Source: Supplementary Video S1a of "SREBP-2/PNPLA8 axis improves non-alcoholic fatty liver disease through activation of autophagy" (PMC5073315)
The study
The authors use mice on a high-fat diet, primary mouse hepatocytes and cell lines to test how statin treatment, SREBP-2 and PNPLA8 relate to stored lipid and autophagy.

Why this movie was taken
To follow PNPLA8 and the autophagosome protein LC3B together in living cells. PC-3 cells (a human line, called lipid-rich in the paper) were co-transfected with PNPLA8-GFP (green) and LC3B-RFP (red) and imaged about 24 h later by confocal time-lapse with a 63x oil objective. Layout, from the frames: red top left, green bottom left, transmitted light top right, merge of all bottom right; in the merge, yellow or orange means red and green overlap. Scale bar 10 µm. Shown at 3 frames per second, probably the playback rate; the real interval is not stated and no clock is visible. The first and last frames look quite different; whether this is movement or a change of field is unsure. A companion movie, S1b, shows the GFP control.

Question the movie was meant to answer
Where are the PNPLA8 and LC3B signals relative to each other in living cells, and does this change over time?

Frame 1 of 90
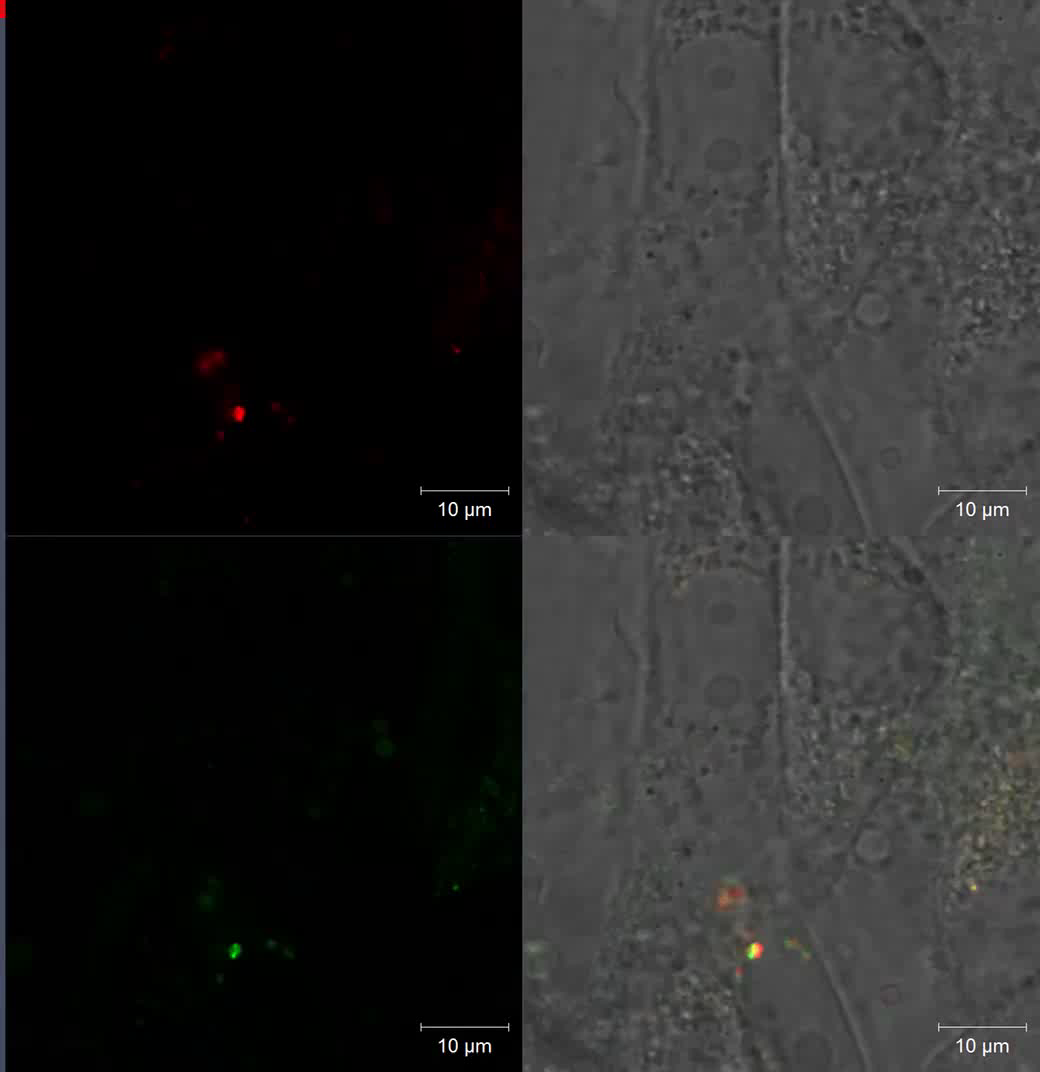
These are crowded PC-3 cells, in which smooth oval nuclei with round nucleoli sit among granular cytoplasm that probably includes lipid droplets, although no lipid dye identifies them. PNPLA8 belongs to a family of lipid-cleaving enzymes; other work places it largely on mitochondria, peroxisomes and ER, and describes phospholipase activity. LC3B starts out diffuse in the cytosol and, when autophagy is induced, is joined to phosphatidylethanolamine on the growing autophagosome membrane, so it concentrates into puncta. If autophagosomes engulf lipid droplets (lipophagy), lysosomes can then break down the fat. The movie asks whether PNPLA8 shares these LC3B structures and stays with them.

At the start, only some cells express the reporters strongly, as expected after transient transfection. Near one nucleus, a compact body about a micrometre across carries both proteins, overlapping in part, with PNPLA8 weighted to one side and LC3B to the other. Smaller puncta beside it also carry both, while a neighbouring, blurrier cluster is rich in LC3B and poor in PNPLA8. The association is therefore already present but uneven. The side-by-side offset may reflect adjoining membrane domains, or movement between channel scans. Puncta could also be overexpression aggregates or lysosomes, and one frame cannot show autophagic flux.

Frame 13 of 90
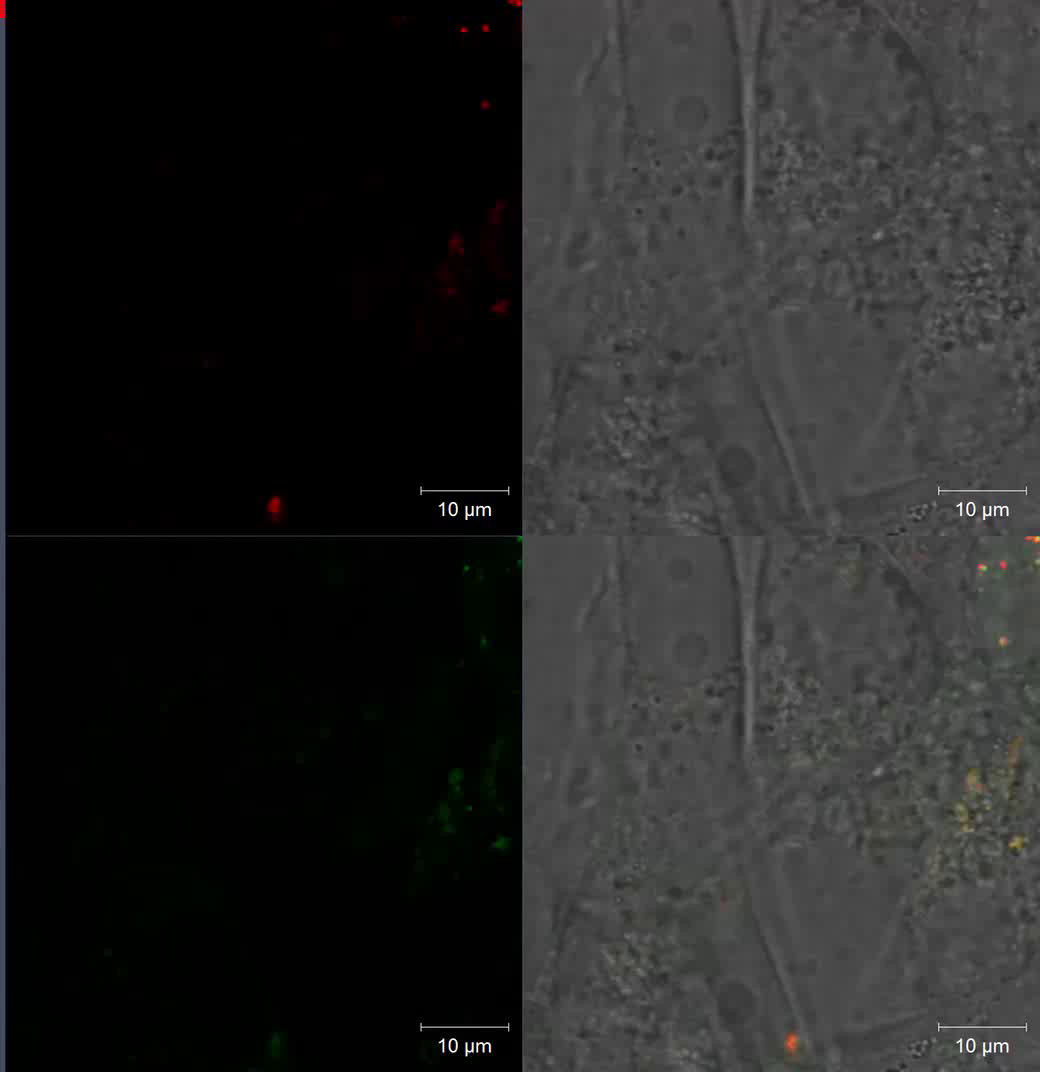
PNPLA8 and LC3B mark a small, changing group of bodies beside the nucleus rather than one steady body. The compact body is almost gone in the next frame, then returns, and for one frame three small bodies stand close together, each carrying both proteins slightly offset. One main double-labelled body is left. Its two signals swap sides, coincide almost completely and separate again; PNPLA8 then fades before LC3B, leaving only a faint LC3B-weighted trace. This changing offset weakens the idea of fixed adjoining domains and fits a tumbling body, closely apposed vesicles or movement between channel scans. The final loss could be lysosomal breakdown, but the earlier disappearance and return make departure from the thin confocal plane at least as plausible.

Other structures come into view meanwhile. A neighbouring cell shows new puncta, some carrying both proteins, and its granular cytoplasm gains clusters with both. An LC3B-rich body with weak PNPLA8 enters near the lower nucleus. Acid quenching of GFP in an autolysosome could produce that imbalance, as could little PNPLA8 there. The nuclei shift by about 2 to 9 µm, unequally between cells, so the cells themselves are moving and vesicle displacement cannot all be read as transport.

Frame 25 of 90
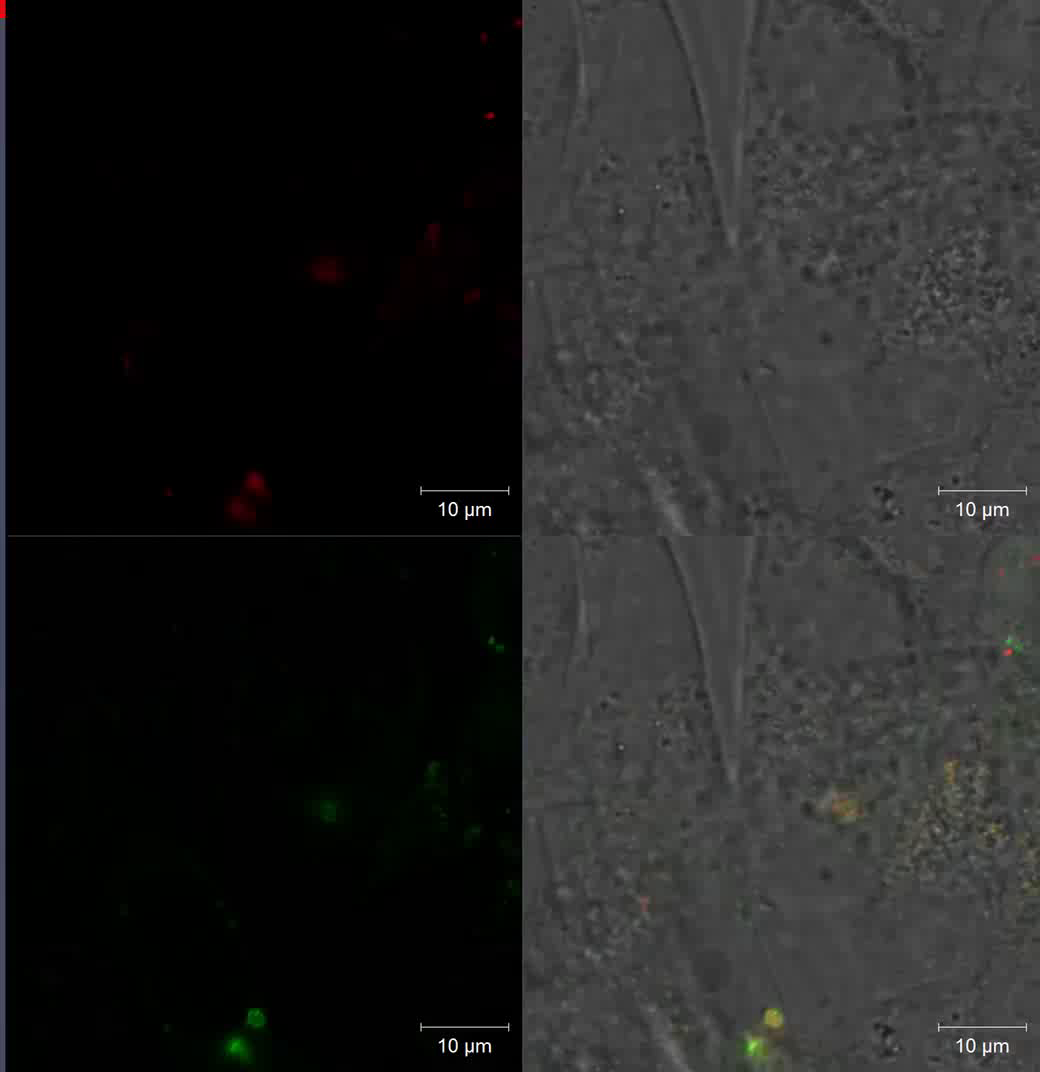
PNPLA8 and LC3B now meet on larger structures beside the lower nucleus. A PNPLA8-rich companion comes in alongside the LC3B-rich body, and by the end one body, about 2 µm across, shows PNPLA8 as a rim with LC3B over the same area, while its neighbour has a bright PNPLA8 focus in hazier LC3B. The rim suggests PNPLA8 on the surface of a vesicle or lipid droplet, but no lipid or lysosome marker can decide. If the first body is the same one, its PNPLA8 gain argues against lasting acid quenching.

The compact body that seemed lost returns brightly, or a similar one does, with the two proteins offset, then fades and briefly reappears mainly as LC3B. This favours passage through the focal plane over the lysosomal breakdown I raised earlier. A new mixed cluster gradually appears beside the granular cytoplasm, yet small puncta in the neighbouring cell end up adjacent but distinct, so association remains selective. The gap between upper cells widens as their edges pull apart.

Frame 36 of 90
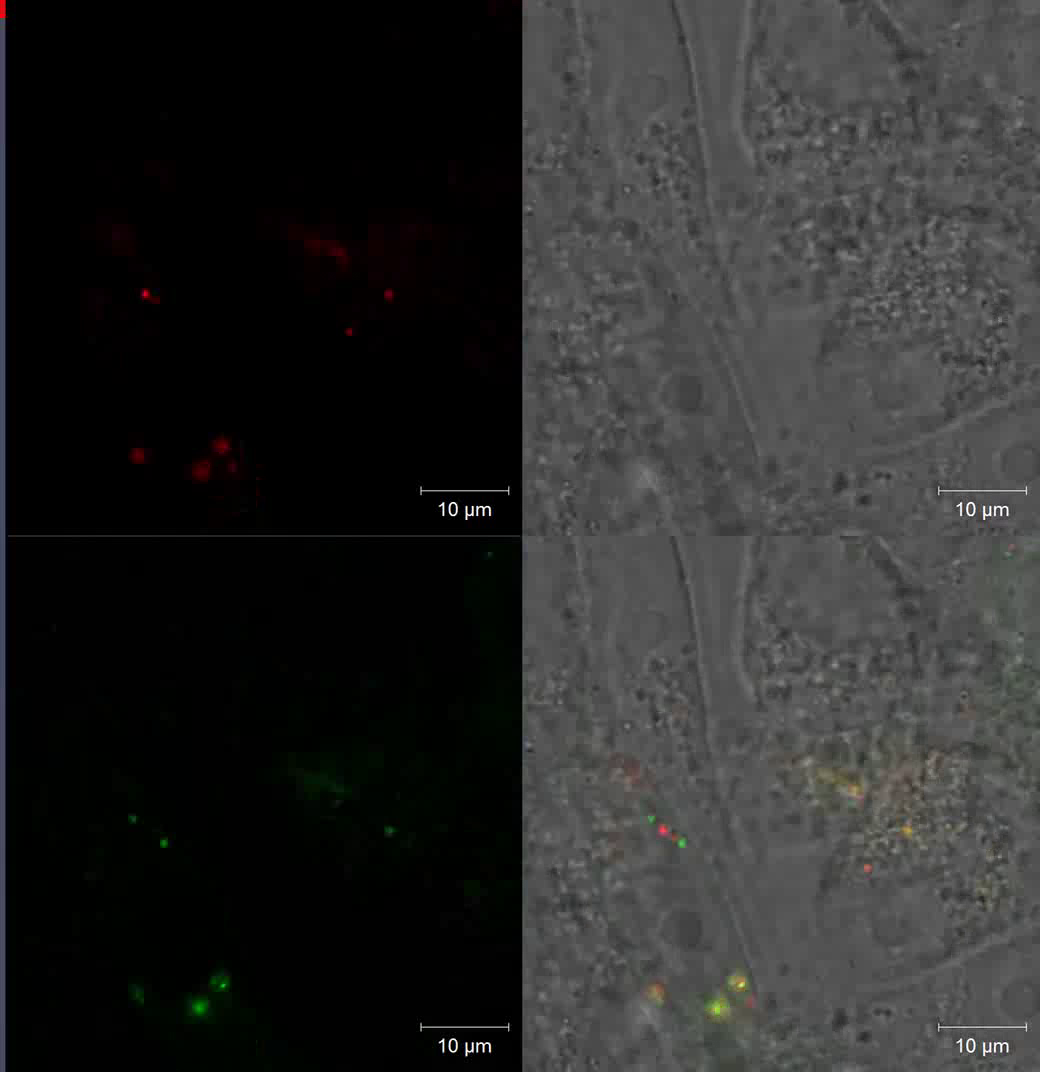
PNPLA8 and LC3B remain together on the large bodies beside the lower nucleus, so this association outlasts the brief coincidences seen elsewhere. The two bodies touch and separate again, without clear fusion. They end about 5–6 µm from where they began, but the nearby nucleolus shifts by a similar amount in the same direction, so cell movement accounts for most of that displacement. An LC3B-rich body with weaker PNPLA8 now lies nearby.

At the opposite end of that nucleus, in adjoining cytoplasm that probably belongs to the same cell, LC3B puncta appear first. PNPLA8 then joins them, and the two proteins end as separate spots alternating along a line about 4 µm long. These could be distinct vesicles on a shared track, probably a microtubule, or fast carriers that moved between channel scans.

The mixed cluster near the granular cytoplasm dims, then returns as a broader patch. Nearby, one punctum carries both proteins while another shows LC3B almost alone, so association is still selective. The cleft between the cells lengthens as their borders rearrange or shift in focus.

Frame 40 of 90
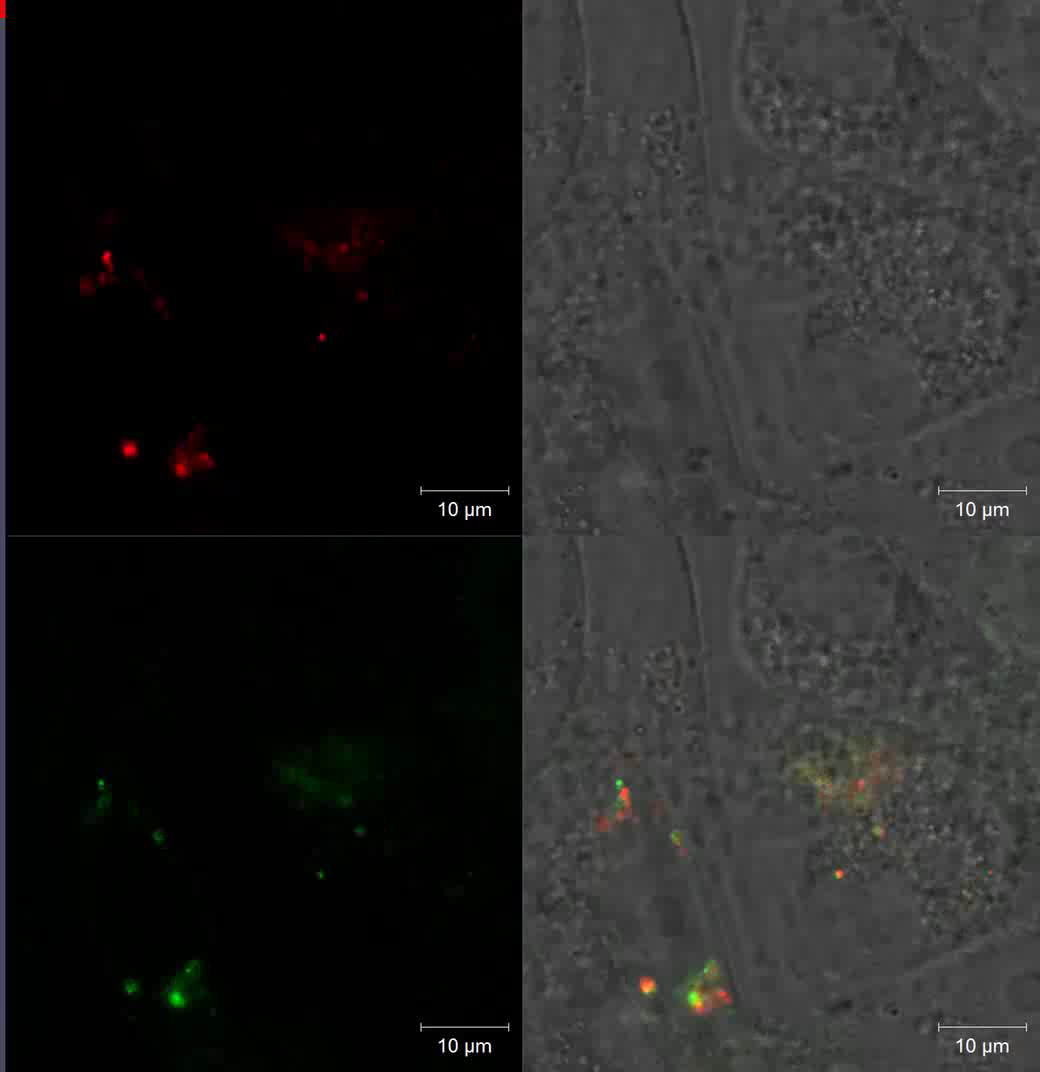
PNPLA8 now appears on an LC3B punctum that lacked it. The small punctum beside the nucleus of the granular cell, nearly pure LC3B before, gains a faint PNPLA8 signal and ends with both proteins slightly offset. This could be late recruitment of PNPLA8, docking with a PNPLA8-bearing vesicle or a focus change, since its LC3B brightens too. My last note's "selective" association may therefore be temporary for some structures. This punctum and its double-labelled neighbour shift together by about 3 µm, suggesting the surrounding cell carries both.

Beside the lower nucleus, the two large bodies gather into one irregular cluster, where PNPLA8 and LC3B keep separate bright foci; this looks like clustering rather than proven fusion. The separate body nearby becomes compact and strongly LC3B-rich while retaining PNPLA8, through LC3B gain or better focus.

The alternating line breaks up within one frame, and its puncta regroup repeatedly, ending with PNPLA8 at the tip of an LC3B cluster. That favours mobile vesicles over a stable array.

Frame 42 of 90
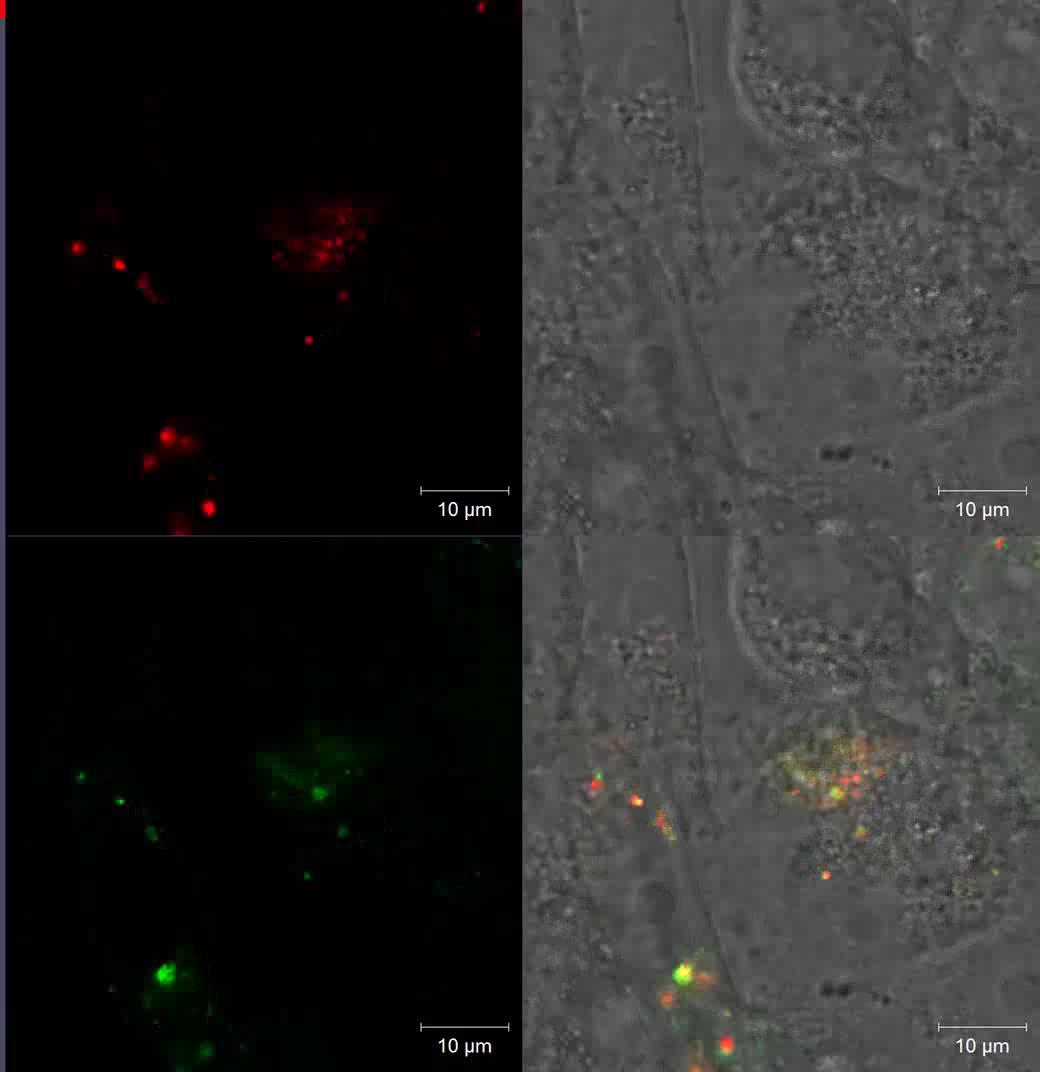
The large LC3B structures beside the lower nucleus break up and regroup. Last note's irregular cluster opens into several bodies, two of them about 9 µm apart by the end. This supports clustering over completed fusion, although exact identities are uncertain over such large jumps. PNPLA8 finishes concentrated on one body about 2 µm across, overlapping much of its LC3B, while the others are LC3B-rich with weak PNPLA8. One of these had a bright PNPLA8 focus beside it a frame earlier, so the two proteins can part within one interval, through separation of docked vesicles or a focus change.

In the adjoining cytoplasm, puncta bunch, then spread along a line of about 9 µm, with both proteins on each group. Repeated alignment makes a shared microtubule track more plausible, with vesicles moving along it.

The granular cell's patch resolves into LC3B puncta and gains a PNPLA8 focus that persists for two frames, through recruitment or sharper focus. Its two nearby puncta keep both proteins throughout, making brief coincidence less likely there.

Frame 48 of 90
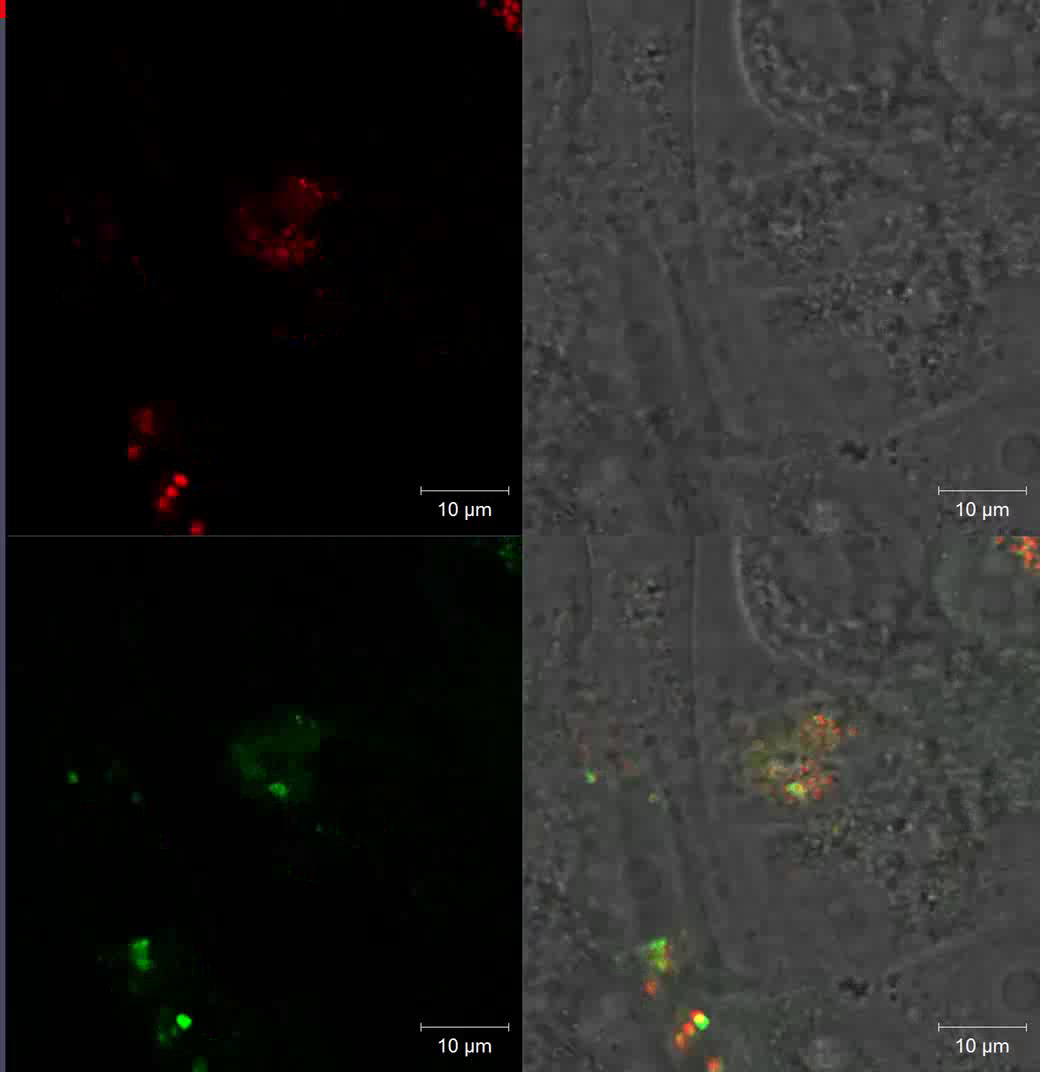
PNPLA8 now settles on a second large LC3B structure beside the lower nucleus. A body that was LC3B-rich and PNPLA8-poor gains a bright PNPLA8 focus within one frame and keeps one through the interval, ending at the tip of a short row of LC3B bodies. The focus does not keep to one side: it lies first on the side toward the nucleus, then on the far side, then returns and crosses again. Docking or recruitment fits this persistence better than chance overlap, but the changing side argues against a fixed patch and suits a tumbling vesicle pair or movement between channel scans. At the upper body the two signals overlap most midway; LC3B then declines while PNPLA8 holds, until both drop by about a third in the last frame.

In the adjoining cytoplasm, the aligned puncta lose most LC3B first, leaving small PNPLA8 spots, some ring-like. Acid quenching would predict the reverse, so LC3B release, parting vesicles or a focus change is likelier.

The granular cell's PNPLA8 focus persists among LC3B puncta as a compact, uneven body, so it remains a candidate vesicle or droplet. Its two nearby puncta fade as the surrounding granules change, probably by leaving the focal plane. A neighbouring cell brings another LC3B-rich cluster with some PNPLA8 into view.

